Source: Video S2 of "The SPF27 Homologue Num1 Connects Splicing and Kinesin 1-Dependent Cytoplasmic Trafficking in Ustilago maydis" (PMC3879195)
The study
The authors delete the gene num1, chosen because a mutation in its counterpart in a mushroom affects nuclear migration. They test what the gene does in the fungus, including in the growth of its filaments (hyphae) and in transport inside them.

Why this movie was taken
It shows early endosomes in a living hypha of strain AB33Δnum1 (num1 deleted); a companion movie shows the parent strain AB33. Filament growth was switched on by moving the cells to nitrate minimal medium, which induces the bE/bW regulator, and filming was 14 h later. Green is Yup1:eGFP, a fusion to an endosomal t-SNARE made from a constitutive promoter; it marks early endosomes, and Yup1 has also been reported on vacuolar membranes. Single panel, GFP fluorescence only, wide-field microscope; 50 frames, 44 ms exposure, one about every 0.26 s for about 12.9 s. The printed clock is hrs:min:sec.msec. Scale bar 10 µm.

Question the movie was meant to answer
Where is the Yup1:eGFP signal in a hypha lacking num1, and does it move, how far and in which directions?

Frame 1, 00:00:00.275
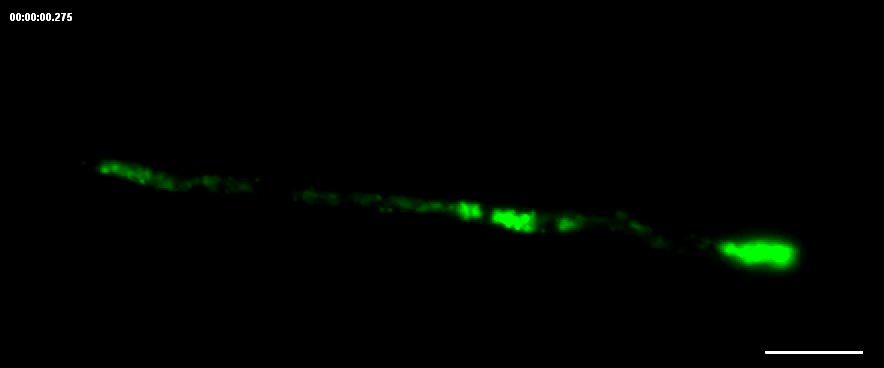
In an *Ustilago maydis* hypha, early endosomes normally shuttle over long distances along microtubules. From other work, kinesin-3 carries them toward microtubule plus ends and dynein carries them back. This traffic distributes membrane and cargo, including mRNAs, along the cell and supports polar tip growth. Yup1:eGFP marks these endosomes, and the experiment asks whether their distribution and two-way movement survive loss of num1, after bE/bW induction has driven the cell into filamentous growth.

At the start, the Δnum1 hypha holds its Yup1 membranes very unevenly. The largest pool fills about 8 µm at one end, and two or three smaller compact pools lie near mid-length. Dim, grainy signal links them, with a nearly empty stretch in the other half and a moderately labelled far end. An even scatter of separate endosomes would look different, so membrane has probably collected at a few sites, as might happen if motor-driven traffic were unbalanced. Vacuolar membranes carrying Yup1 could equally account for the large bodies, and saturation hides any individual endosomes within the brightest one. GFP alone does not establish which end is the growing tip, and a single frame cannot show whether any of this membrane is moving.

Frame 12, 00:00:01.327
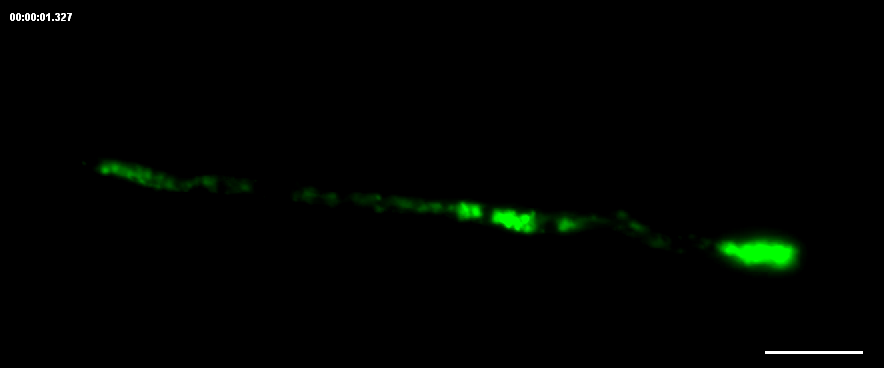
The large Yup1-bearing membranes of the Δnum1 hypha stay where they are for this second. The end pool and the mid-length pools keep their positions and outlines, and even the lumps within the biggest mid-length pool persist. In other *U. maydis* hyphae, motor-driven early endosomes travel at roughly 2 µm/s, so a freely running one would have covered about 2 µm here, a shift easily seen at this scale. These membranes are therefore not being carried as units, which fits either clustered endosomes that are not being moved or vacuoles that normally stay put.

Most dim grains only change slightly in brightness and grouping, and a small spot beside the biggest mid-length pool stays parked. One faint speck in the dim chain between the mid-length pools and the end pool behaves differently: it steps about 0.8 µm toward the end pool in the first half second, near 1.5 µm/s, then blends into the chain. That would fit a brief motor-driven step by one endosome, although three frames of a dim speck do not settle it, and one second is too short to judge how often runs occur.

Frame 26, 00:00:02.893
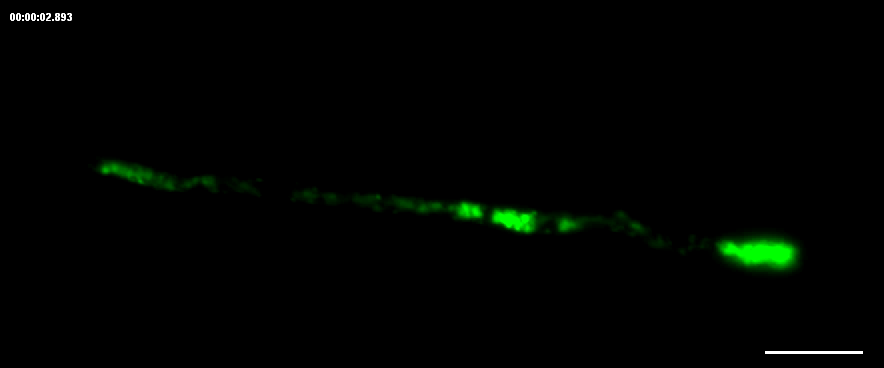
The Δnum1 hypha keeps its large Yup1 membranes parked while a few single specks begin to move. The end pool and mid-length pools hold their positions for another 1.6 s, and the lumps inside the mid-length pools, including the dark cleft in the smaller one, keep their arrangement. Loosely packed vesicles free to move would probably have reshuffled by now, so this membrane is more likely tethered, tightly clustered or part of vacuoles.

The small spot that sat beside the biggest mid-length pool leaves its side after about 2.4 s and travels some 0.7 µm toward the next pool by the end of the interval. Another speck moves about 0.8 µm along the chain toward the end pool, and a lone dot just beyond the labelled far end drifts about 0.5 µm back toward it, showing that the hypha extends past its labelled membrane. These short, one-way steps at up to about 1–1.5 µm/s look more like endosomes being pulled than jiggling in place. Beside the nearly empty stretch, grains at the inner edge of the far-end segment spread by roughly 1 µm into the gap, but none has crossed it yet.

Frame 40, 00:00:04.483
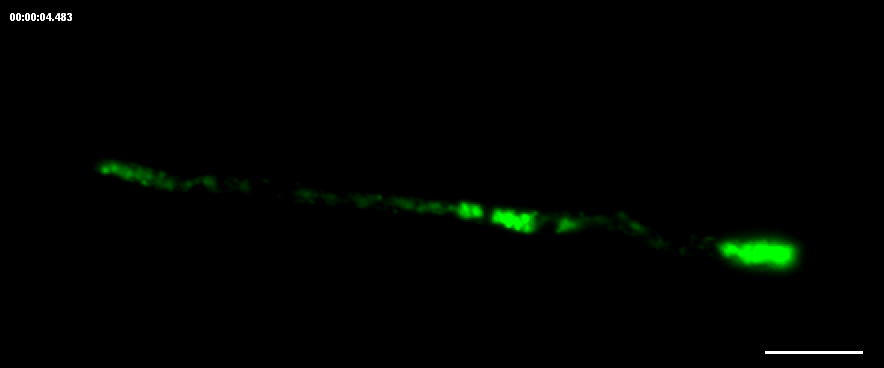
The Δnum1 hypha moves individual endosomes over short distances while its bulk membrane stays put. The speck that left the biggest mid-length pool finishes a run of about 1.6 µm at roughly 1.2 µm/s and docks at the edge of the smaller pool next to it, so membrane does pass between pool borders. From about 3.7 s a second speck in the chain runs the other way, toward the mid-length pools, covering about 1.7 µm in 0.8 s. That pace matches the 2 µm/s or so of motor-driven endosomes elsewhere, so motors can evidently still engage a Yup1 endosome without Num1, in both directions along the cell.

The end pool and mid-length pools keep their positions and lumps over 4.2 s, when a steady run would have covered some 8 µm, and a small spot in the chain also stays fixed. In the nearly empty stretch one speck has detached from the far-end segment and advanced about 0.5–1 µm, and a second has appeared beyond the middle of the gap. The lone dot beyond the far end closes in and merges with the labelled segment. Most of this membrane could still be vacuolar or clustered; only a few specks are mobile.

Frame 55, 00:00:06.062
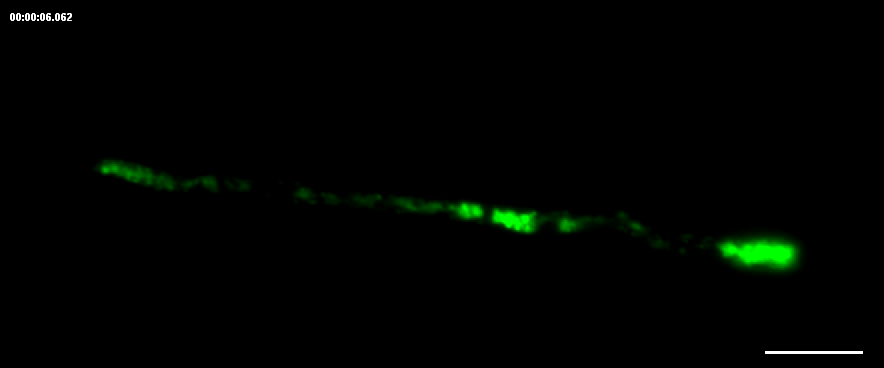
The Δ*num1* hypha carries endosomes across the nearly empty stretch and out of the end pool, while its bulk membrane stays parked. One speck that detached from the far-end segment advances about 1.7 µm through the gap toward mid-length. A second, first seen past the middle of the gap, covers about 1.4 µm in 0.8 s and joins the dim chain by 5.3 s. A fainter speck then seems to travel back toward the far end. The specks follow the two edges of the gap, so something bulky, perhaps a nucleus or large vacuole, probably fills its middle and leaves room for transport along the sides.

Beside the end pool, a speck starting about 1 µm away moves roughly 2.3 µm toward mid-length in about 1 s, then nearly stops. Its 2 µm/s pace matches motor-driven endosomes, and a dim spot just beyond it stays fixed, so drift of the whole cell cannot explain it. The speck that was already heading for the mid-length pools runs about 2 µm more along the edge of the smallest one. Motors therefore still engage in this mutant, but the runs are few and short. Without knowing microtubule polarity the motor cannot be named.

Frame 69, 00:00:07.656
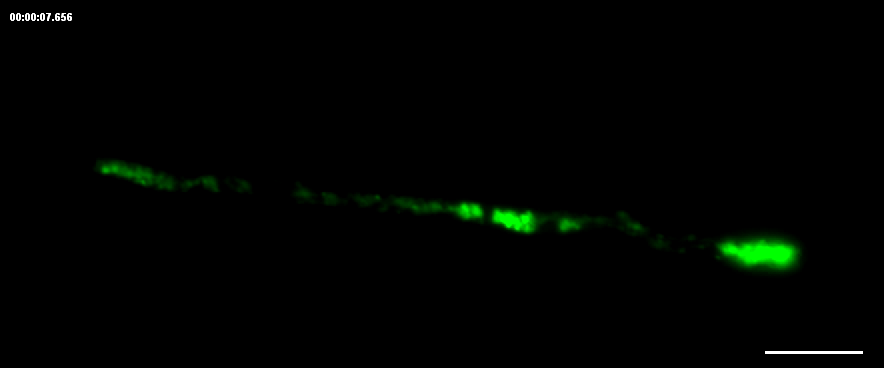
The Δ*num1* hypha now moves single endosomes both away from and toward its end pool. From about 6.3 s a speck separates from the place where the earlier run had stalled and travels roughly 2 µm toward mid-length in about a second, reaching the dim chain. It may be the same endosome resuming after a pause. From about 6.9 s another speck closes on the end pool, moving about 1.2 µm in half a second to the pool's edge, while a neighbouring speck stays fixed. Both paces fit motor-driven movement, so traffic in both directions survives without Num1. The pool's glare hides whether the second speck joins it.

In the nearly empty stretch, the speck that left the far-end segment reaches the border of the mid-length chain at about 6.6–6.9 s, having covered some 2.5 µm at roughly 1 µm/s, then backs off by about 0.5 µm and fades. A fainter one reaches the far-end side at about the same time. The bulk of the Yup1 membrane still does not travel: after about 7.4 s, when a steady 2 µm/s run would have covered some 15 µm, the end and mid-length pools keep their positions and internal lumps.

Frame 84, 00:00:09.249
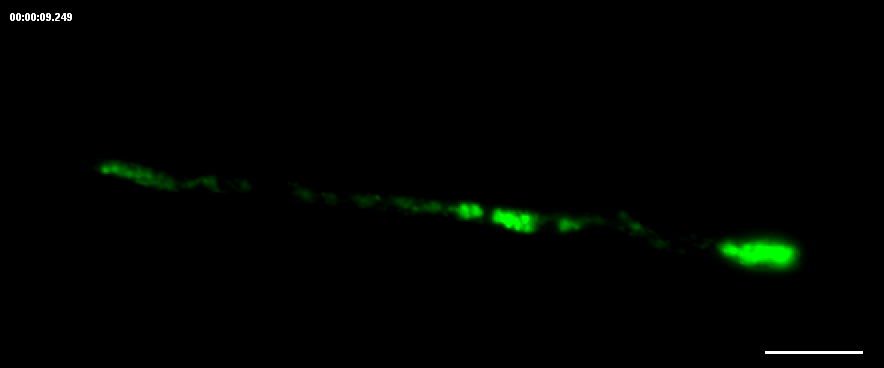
The Δ*num1* hypha makes another clear endosome run in this interval. A speck emerging from the dim chain between the end pool and mid-length moves about 2 µm farther toward mid-length between roughly 7.9 and 9 s, at close to 2 µm/s. It continues in the direction and along the line of the speck that left the end pool earlier; if it is the same endosome, that endosome has travelled about 6–7 µm with pauses, a run stitched together from short pieces. The speck that reached the end pool is gone from its edge about half a second later. It may have joined the pool or left focus, but the pool shows no matching change, so delivery cannot be claimed.

In the nearly empty stretch a faint speck reappears and advances about 1 µm toward the border of the mid-length chain, possibly the one that had backed away. A lone dot is again visible beyond the labelled far end and stays there. The end and mid-length pools remain in place after about 9 s, when a steady 2 µm/s run would have covered some 18 µm, so a few mobile endosomes move through a hypha whose bulk Yup1 membrane is parked.

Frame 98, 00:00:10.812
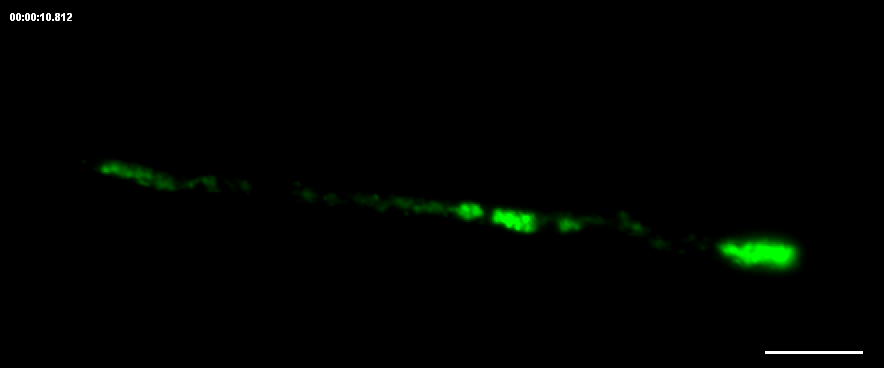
The Δ*num1* hypha shows slow directed transport as well as local rearrangement. Between the nearly empty stretch and the mid-length pools, a broad, dim patch travels about 2 µm along the chain toward those pools in 1.6 s, while the small spot at its edge stays fixed. Because the patch keeps moving one way, it probably contains one or more endosomes carried a little out of focus rather than membrane spreading in place. The speck at the border of the gap completes its approach by about 9.7 s, entering the chain and then parking as a discrete spot. A faint speck also runs about 2 µm in a second along the edge of the smallest mid-length pool, away from the end pool.

The end and mid-length pools keep their positions after about 10.5 s, when a steady 2 µm/s run would have covered some 21 µm, and the lumps in the mid-length pools persist. The picture is therefore not a complete stop: individual endosomes run for a micrometre or two and then halt, while large bodies, which may be vacuoles or endosome clusters, stay fixed. How far this falls short of normal traffic has to be judged against the parent strain.

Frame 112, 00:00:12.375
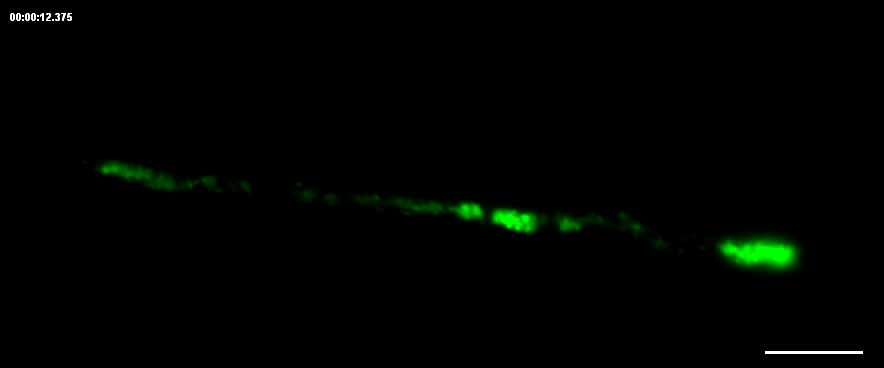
The Δ*num1* hypha ends the observation with its bulk Yup1 membrane parked and a few endosomes still running. After about 12.1 s, when a steady 2 µm/s run would have covered some 24 µm, roughly a third of the labelled length, the end and mid-length pools have not moved and the lumps inside the mid-length pools keep their arrangement. In the chain between the end pool and mid-length, one speck moves about 2.7 µm toward the mid-length pools in 1.6 s, while a fainter one moves nearly 2 µm the opposite way in 0.8 s. The spot that entered the chain beside the nearly empty stretch stays parked.

In other *U. maydis* work, kinesin-3 carries endosomes along antiparallel microtubules in the middle of the hypha, while the microtubules near the ends share one polarity (PMC5476193). Num1 binds the kinesin-1 Kin1, which brings dynein to the microtubule plus ends (PMC5832149), so fewer dynein-driven departures could help explain the accumulations. That is a guess here: some pools may simply be vacuoles. Because the surviving runs go both ways at near-normal pace but stop early, the remaining motors and tracks seem usable, and the movie cannot say which step of transport is impaired.

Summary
In *U. maydis* hyphae, kinesin-3 and dynein normally carry early endosomes both ways along microtubules, distributing membrane and cargo and supporting tip growth (known from other work). In this Δ*num1* hypha, Yup1 membrane was already uneven at 0.28 s. It filled a large pool about 8 µm long at one end and smaller mid-length pools, with a dim chain, a nearly empty stretch and a moderately labelled far end making up the rest. The pools kept their positions, and the mid-length pools their internal lumps, to 12.4 s, long enough for a steady 2 µm/s run to cover about 24 µm. Between them, a few dim specks made short directed runs, mostly 1–3 µm at about 1–2 µm/s and in both directions. One left the vicinity of the end pool at 4.5 s, paused, and may have gone 6–7 µm toward mid-length by about 9 s. Others crossed the nearly empty stretch or docked at a pool's edge. Bulk Yup1 membrane was therefore parked, as clustered endosomes, vacuoles or both, while sparse two-way endosome traffic survived.

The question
The movie answers most of the question. Location: Yup1:eGFP is concentrated in an end pool and mid-length pools, with weaker signal along much of the hypha (all frames). Movement: no pool travels (0.275, 6.062 and 12.375 s), but single specks do, for example along the chain toward mid-length at 3.7–5.5 s, away from the end pool at 4.5–5.5 s, toward it at 6.9–7.4 s, and across the gap at 4.2–6.9 s. Distances are usually 1–3 µm, in both directions. In the companion parent movie, endosomes run along most of the filament and the signal pattern changes far more within half a second, although bright immobile bodies are present there too. So immobile pools alone are not the defect; the clearer difference is how few endosomes run. This rests on one field per strain, filmed at different frame intervals, so it is a comparison, not a measured effect of losing Num1. Faint, fast or glare-hidden endosomes could still be missed.

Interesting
1. The mid-length pools keep their lumps and the dark gap between the two largest. They may be vacuoles or tethered endosome clusters; confidence in the persistence is high, in either identity low. A vacuolar lumen dye, an endosome-specific marker and photobleaching of one pool would separate them.

2. The nearly empty stretch, about 4 µm long, is crossed by specks that keep to its two edges. A bulky unlabelled body, such as a nucleus or large vacuole, may fill its middle; passage within seconds argues against a closed septum. Confidence in the passage toward mid-length is good, since one speck is followed from the far-end side to the chain; the return passage is faint, and the cause is a guess. Nuclear, vacuolar and cell-wall labels would test it.

3. Runs keep a near-normal pace but end early, with pauses and at least one reversal, while neighbouring spots stay fixed. This suggests that motors still work once engaged and that starting or sustaining runs is limiting. Confidence in the runs is good, in the explanation low. Num1 binds kinesin-1, which delivers dynein to microtubule plus ends (PMC5832149), so imaging dynein with endosomes, with and without a microtubule-depolymerising drug, would test it.

